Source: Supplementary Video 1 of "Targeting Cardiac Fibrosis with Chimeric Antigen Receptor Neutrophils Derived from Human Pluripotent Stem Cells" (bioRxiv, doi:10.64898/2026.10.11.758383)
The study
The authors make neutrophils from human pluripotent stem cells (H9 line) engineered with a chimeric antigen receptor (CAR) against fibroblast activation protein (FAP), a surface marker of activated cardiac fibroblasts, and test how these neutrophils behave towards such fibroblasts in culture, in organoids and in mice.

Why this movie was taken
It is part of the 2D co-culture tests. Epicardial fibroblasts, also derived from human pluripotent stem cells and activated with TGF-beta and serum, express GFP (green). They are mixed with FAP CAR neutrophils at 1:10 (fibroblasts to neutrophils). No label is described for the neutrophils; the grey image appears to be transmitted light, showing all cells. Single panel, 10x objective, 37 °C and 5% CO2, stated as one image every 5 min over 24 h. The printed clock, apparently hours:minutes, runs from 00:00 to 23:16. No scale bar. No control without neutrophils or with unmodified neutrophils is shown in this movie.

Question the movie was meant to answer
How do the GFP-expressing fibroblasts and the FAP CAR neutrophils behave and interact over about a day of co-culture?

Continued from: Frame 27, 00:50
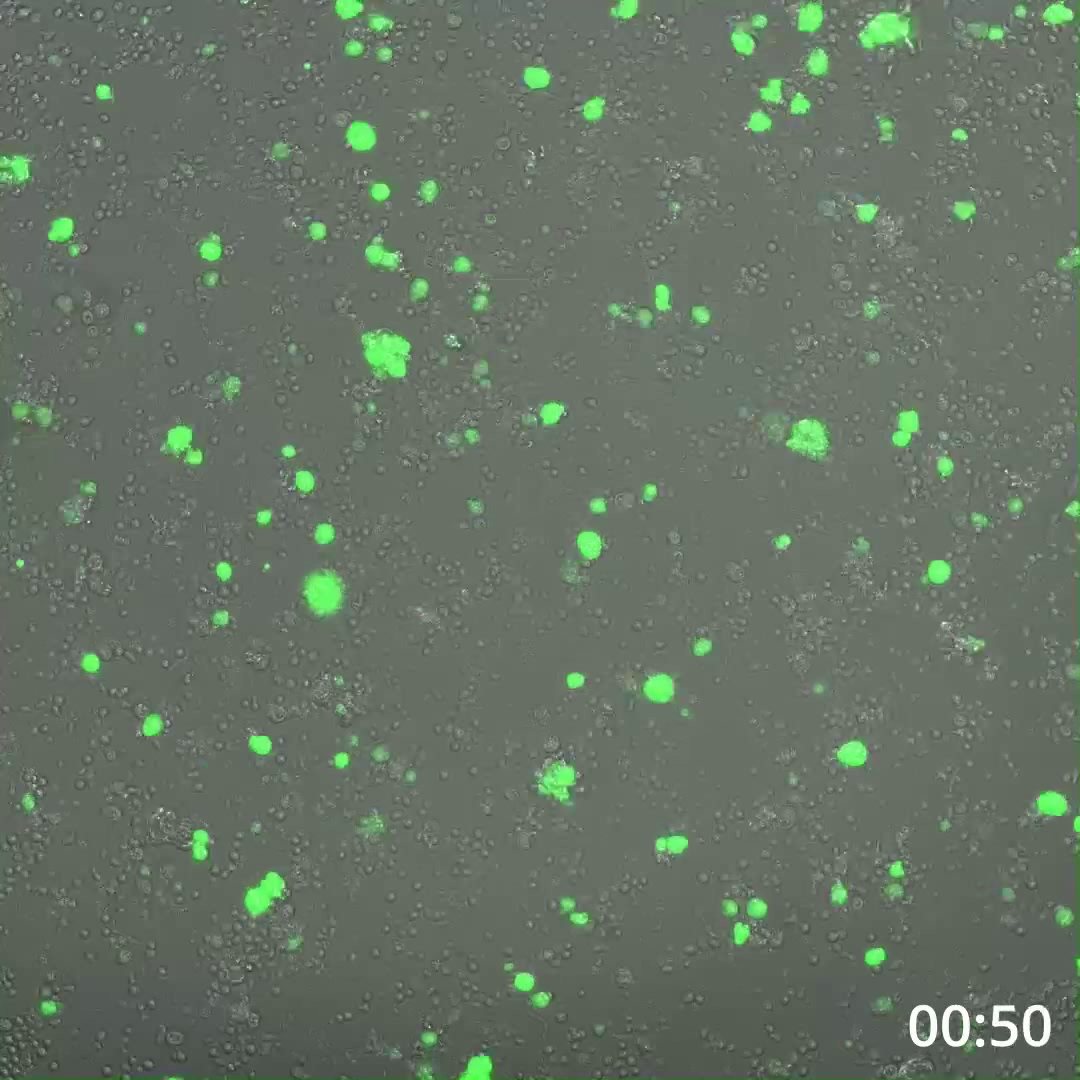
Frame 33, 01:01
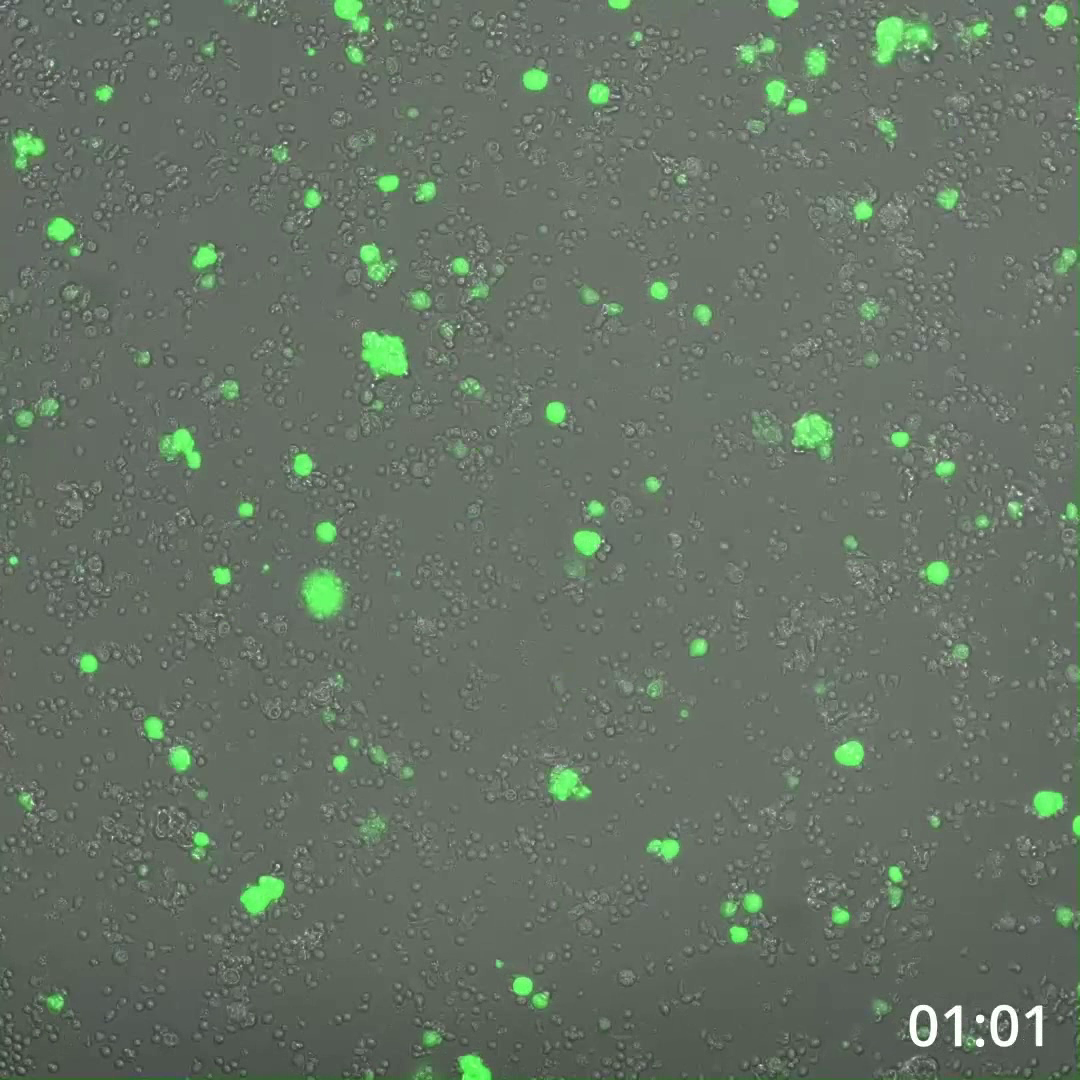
Fibroblast lysis continues, and one death now shows GFP release directly. A large, bright, rounded cell is intact at 00:53. By 00:57 it has shrunk to a smaller, irregular body within a faint GFP haze, and by 01:01 only a pale, granular body is left. Cytosolic protein escaping through a ruptured membrane and diffusing away explains this better than detachment. A second large fibroblast loses its signal between 00:53 and 00:57, leaving pale, granular material with only traces of GFP. The upper member of a bright pair goes by 00:53 beside an unchanged partner, and several other cells become pale bodies in place, so lysis accounts for most losses; a few leave nothing visible and may have detached.

Mixed clumps are becoming more uneven: in several, compact bright parts now sit beside dim, granular, GFP-mottled parts touching small cells. Some members may be failing, or neutrophils may be pulling the clump apart and covering it. The recovered contrast of the small cells supports the earlier focus explanation. Surviving fibroblasts stay rounded, and CAR killing still cannot be separated from seeding injury.

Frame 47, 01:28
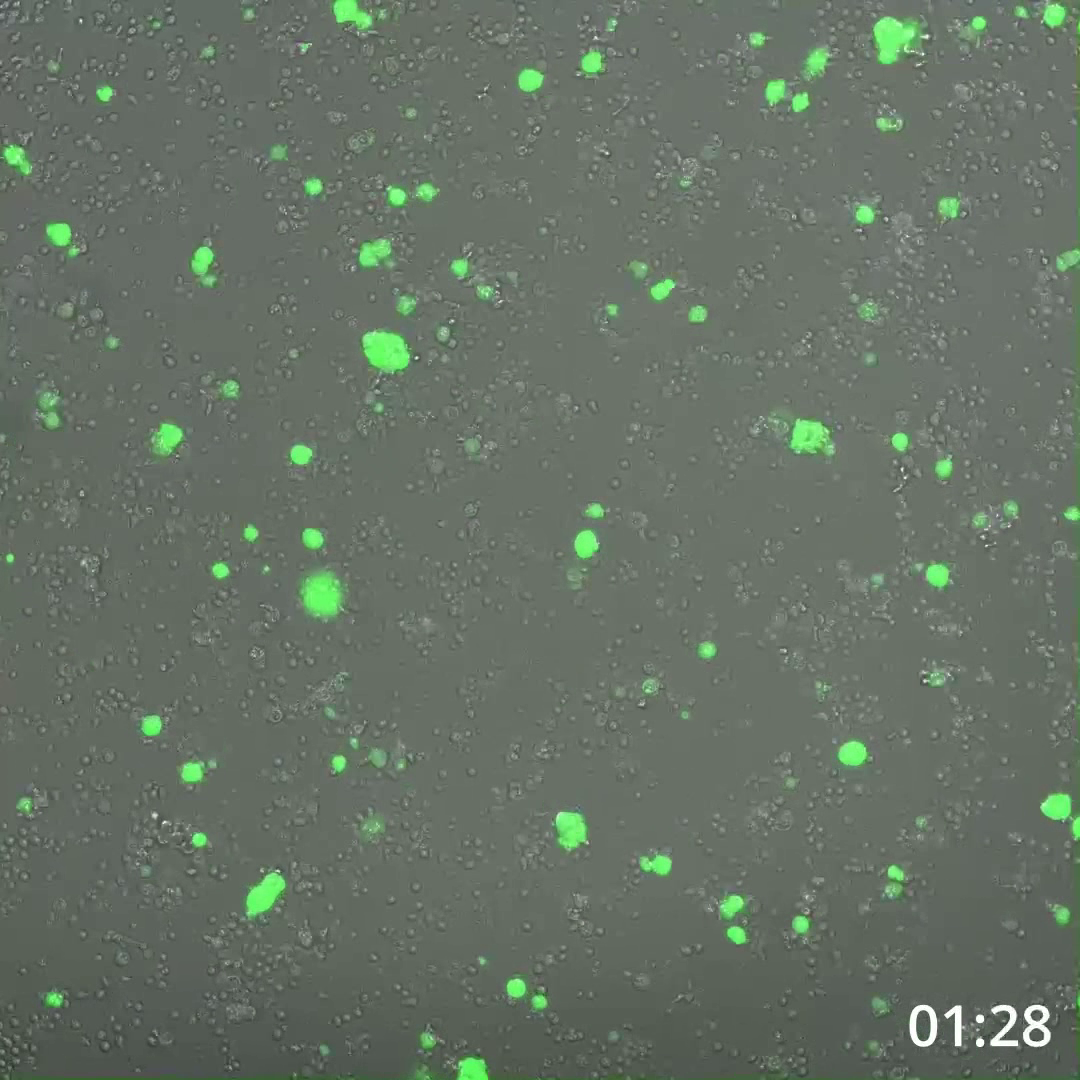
Surviving fibroblasts are pulling together more tightly, while others are still being lost. The large knobbly clump becomes a smooth oval. The ragged mixed clump moves about its own width, changes shape repeatedly and ends more compact, and a clump with a protruding cell draws it in. Cadherin adhesion plus actomyosin contraction probably rounds them up, as in other suspended, poorly attached cells. Shedding of loose or dying members, or neutrophils pushing from outside, could contribute. The unevenness noted at 01:01 was therefore partly a passing stage rather than steady clump break-up.

A bright isolated fibroblast loses its GFP by about 01:12 and leaves a pale, round body in place, so membrane rupture is the better reading. Another goes between about 01:20 and 01:24, leaving at most a faint haze, so detachment is not excluded there. Single cells still travel several diameters, and none has spread, so anchorage remains poor. The small cells again look fainter, probably through focus, and no CAR-specific attack can be identified.

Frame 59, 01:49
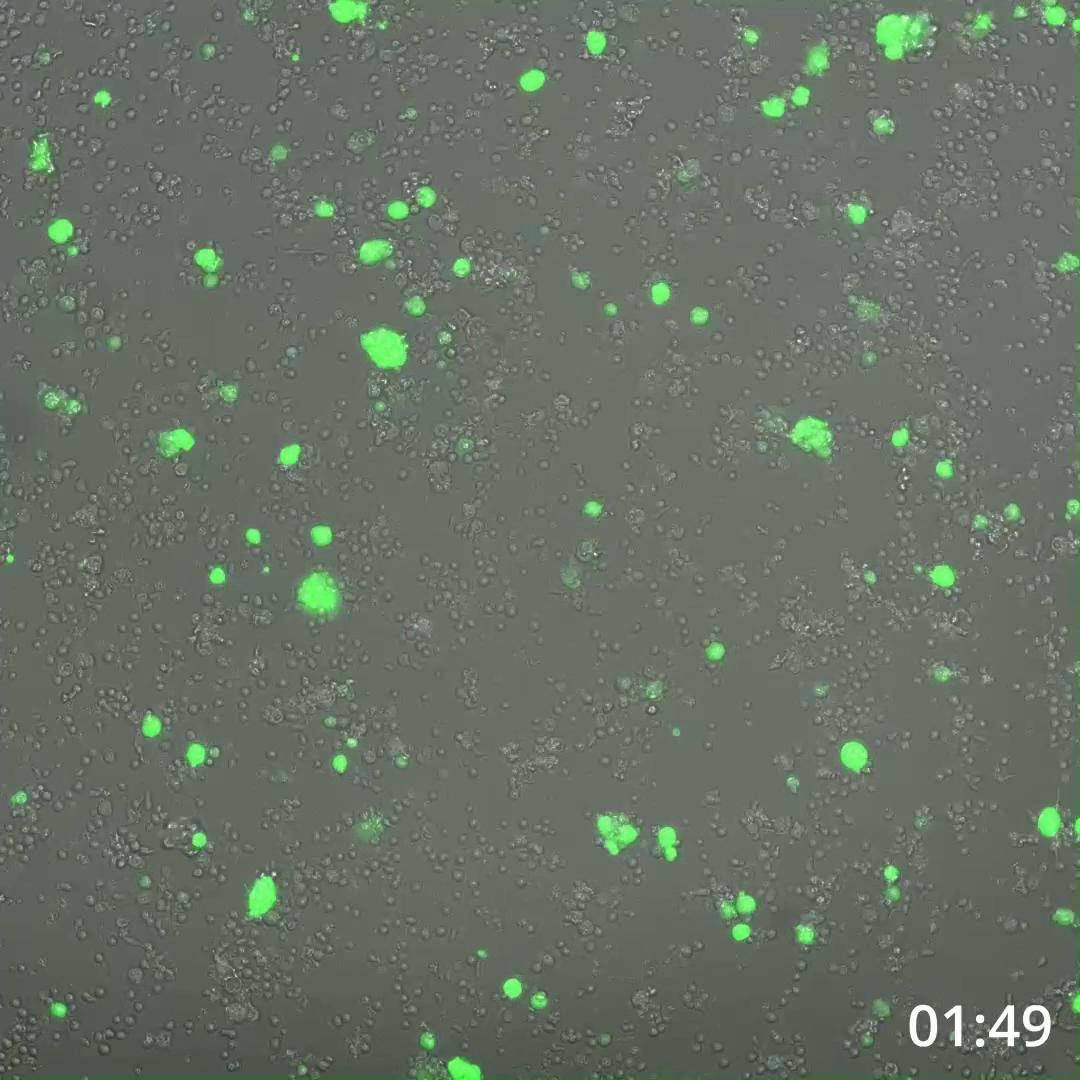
Lysis of single fibroblasts continues, while the fate of the clumps diverges. A large, bright cell rounds up between 01:28 and 01:38, then loses almost all its GFP by 01:42, leaving a smaller, faintly fluorescent granular body in place. Its nearby companion keeps its signal, so membrane rupture explains this better than detachment or focus.

One previously compact clump shifts by about its own width toward a neighbouring pair, becomes knobbly by 01:38 and then opens into separate bright lobes with unlabelled granular material between them. Neutrophils may be working in between the fibroblasts and loosening their contacts, or some members may have lysed and left gaps. A two-lobed clump meanwhile shortens into a smoother oval, so the tightening noted at 01:28 is not general.

Small granular cells now appear in more distinct groups, possibly neutrophils gathering, although sharper focus contributes. Survivors remain unspread, and CAR dependence is still untested.

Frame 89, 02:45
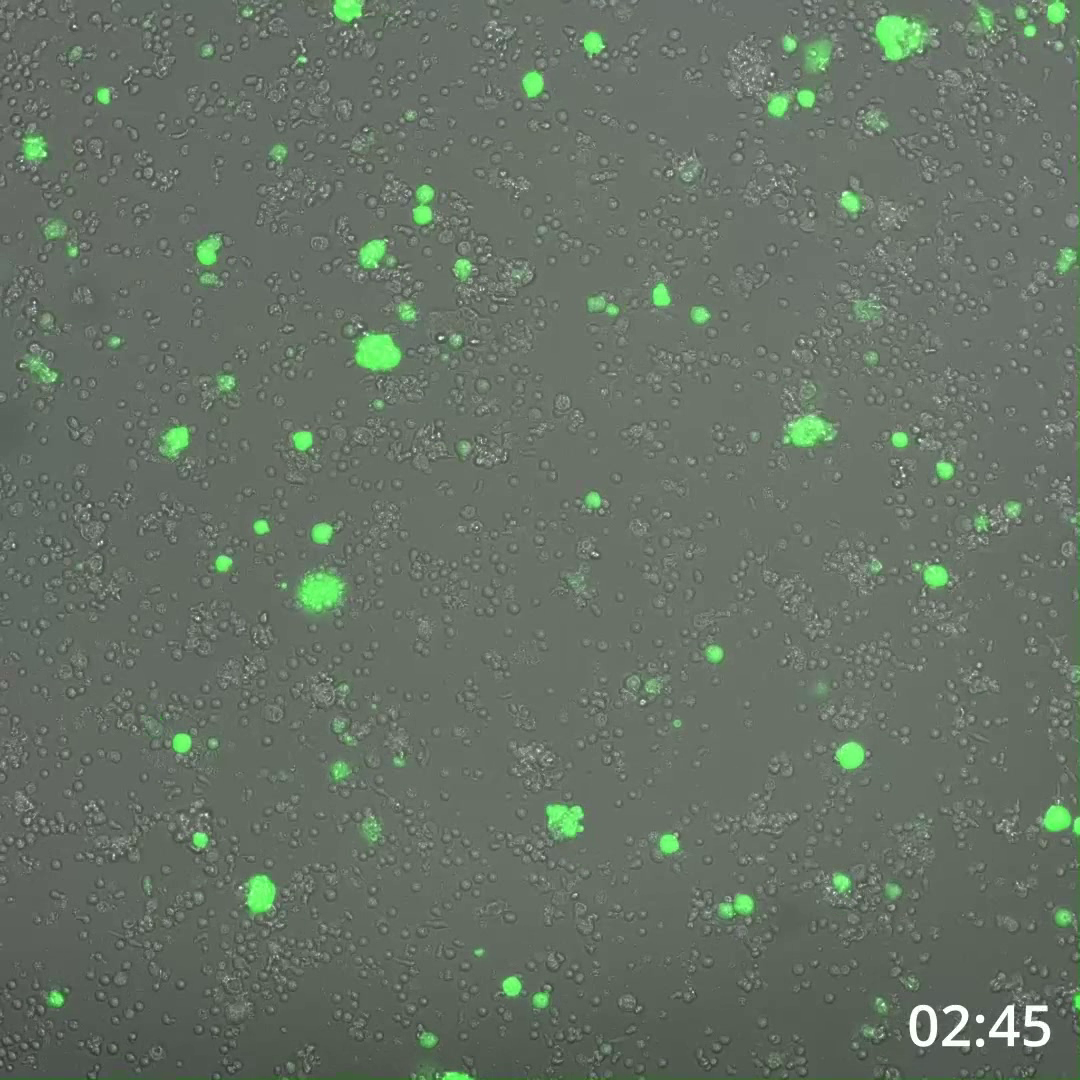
Fibroblasts are still dying singly, while clump opening proves reversible. One large bright cell loses most of its GFP at about 02:30 within a single four-minute step, but keeps a dim, mottled signal in place to 02:45; a partial leak fits, or a membrane that opened and left bound protein behind. Another goes between 02:37 and 02:45, leaving a pale round body beside an unchanged neighbour, and a third, from a trio at about 02:20, leaves a faint granular body where it stood. Both fit membrane rupture and GFP escape. Another instead becomes ragged and dimmer after 02:16, perhaps injured without abrupt rupture.

The clump that had opened at 01:49 is compact again by 02:01, moves as a unit, becomes oval by 02:26 and is knobbly by 02:45. Its earlier gaps therefore probably reflected rearrangement or rolling rather than lasting break-up by neutrophils. Actomyosin contraction and jostling neutrophils could both contribute.

Some small cells now form denser granular groups, including ones without bright fibroblasts. Neutrophils could be clustering around one another or debris, so this does not show FAP recognition. Nearly all survivors remain unspread.

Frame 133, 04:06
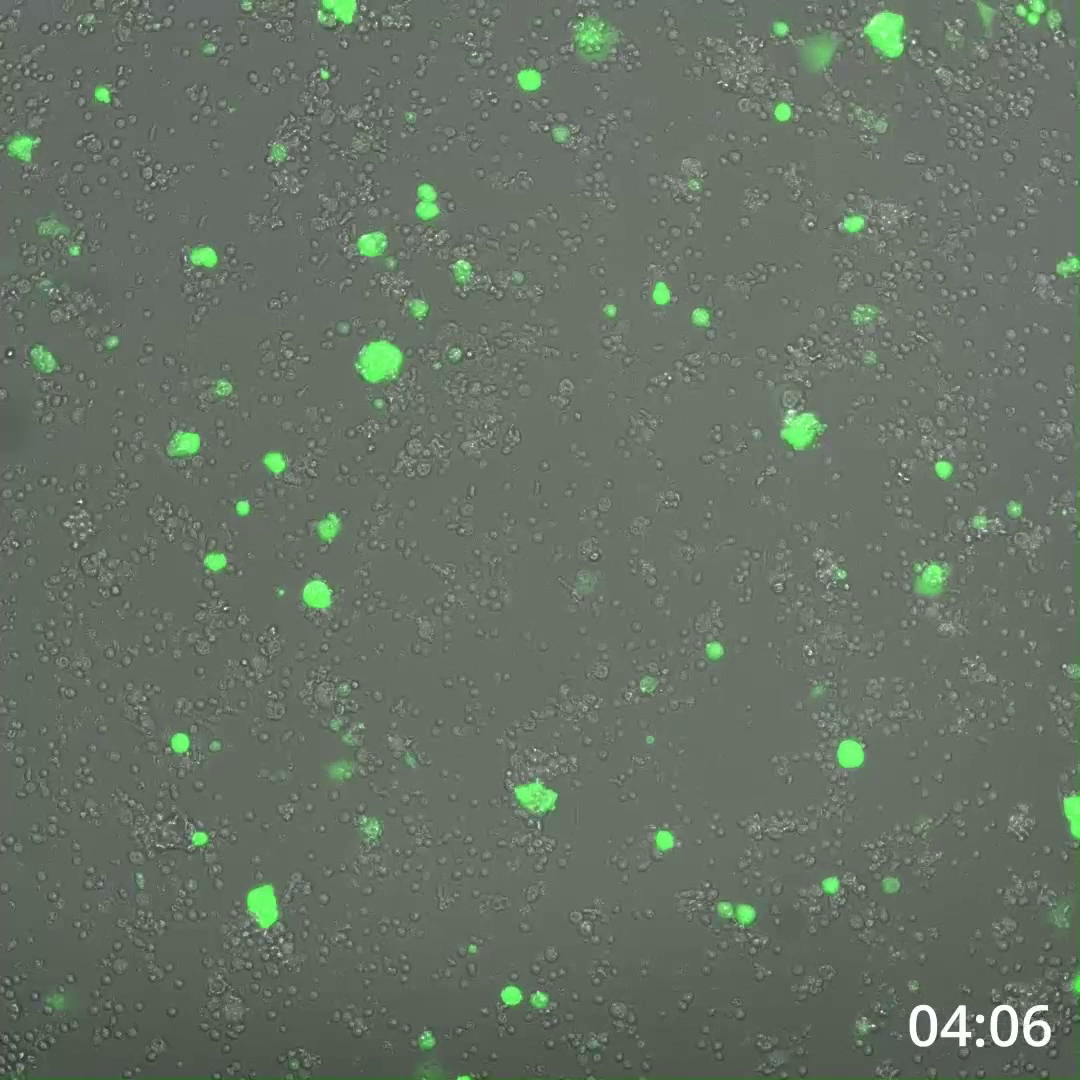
Some fibroblasts are now attaching and flattening while others are still lost one at a time. One cell near the field's edge has become a broad, smooth, diffuse patch by about 03:15 and is wider still at 04:06. Another fades to such a patch between 03:37 and 03:51 and stays, and a third blurs at its edges by 04:06. Leaked cytosolic GFP should disperse within minutes, so integrin-based spreading of thin cells slightly below focus explains these lasting patches better than lysis.

Two isolated bright cells do go, one at about 03:12 and another shortly before 03:30. The second leaves a small pale granular body, so rupture is likely; the first leaves too little to exclude detachment.

One fibroblast clump keeps prolonged company with small cells. It reaches a granular group, probably neutrophils, by 03:01 and stays against it until 04:06, repeatedly changing shape but retaining GFP. Adhesion probably holds them together, but this shows neither FAP recognition nor killing. Elsewhere a large fuzzy, knobbly fibroblast body becomes a smaller, smooth sphere after 03:37, as neutrophils leaving its surface, shedding, injury or focus could explain.

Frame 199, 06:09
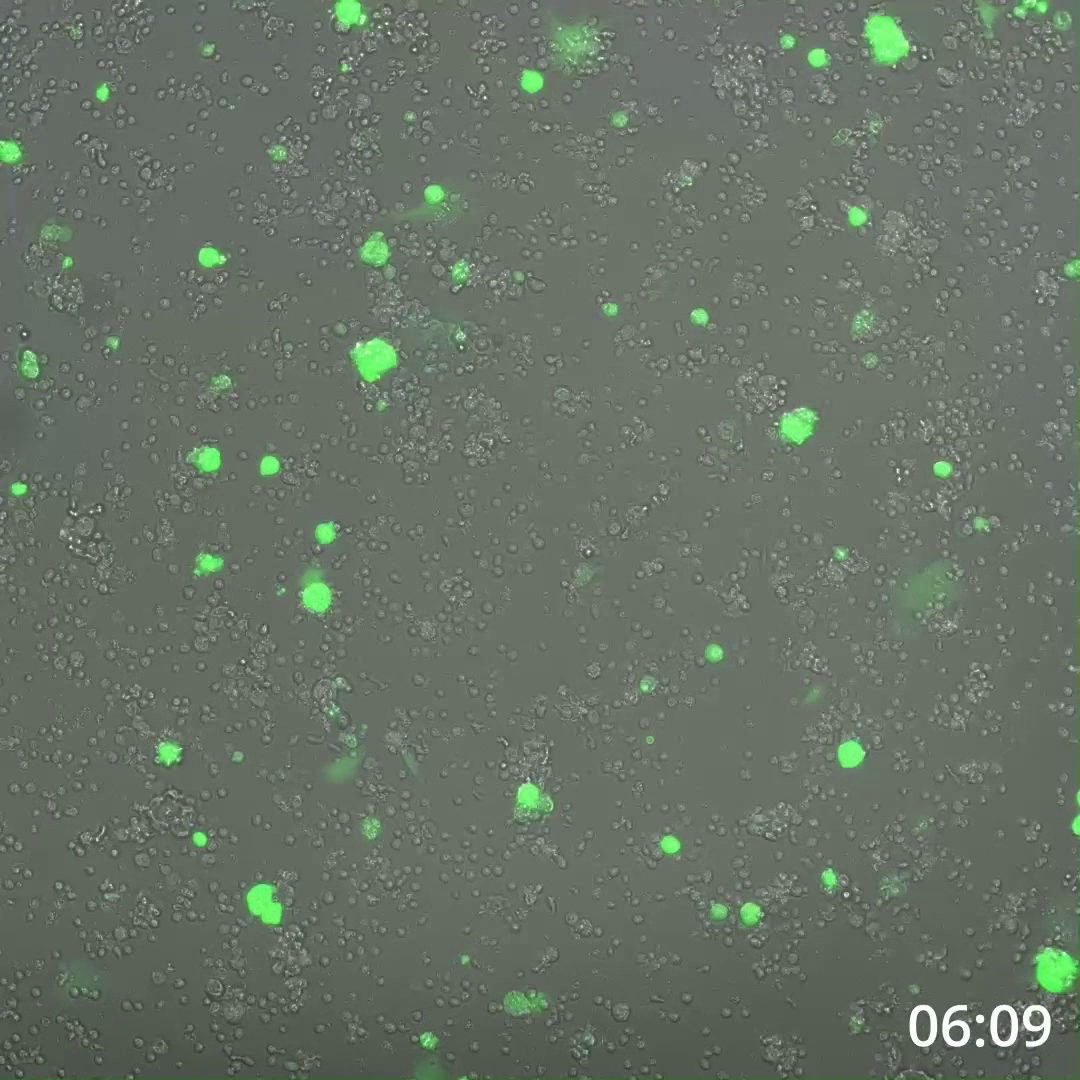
Fibroblasts are now flattening in several places, and one of them has already pulled back. The mottled, blurring cell of 04:06 becomes a broad, faint patch by 04:29 with almost unchanged total GFP and is still there at 06:09, so its membrane is intact and it has gripped the dish through integrins. One member of a touching pair also dims by 04:29 and ends as a patch with tapered extensions beneath its still-round neighbour, and a few other faint bodies look spindle-like.

A cell that had been a broad patch for more than an hour gathers between about 04:48 and 04:55 into a compact, bright, rounded body and stays so. Its signal concentrates as the area shrinks, which fits loss of adhesions and actomyosin contraction rather than settling into focus.

Losses continue: one bright fibroblast leaves granular material with traces of GFP at about 05:40, and another vanishes just before 06:09 without a clear remnant, so lysis and detachment both remain possible.

The clump beside the granular group stays there, now part compact and part mottled. Prolonged contact therefore still shows no rapid killing, and most bright fibroblasts remain rounded.

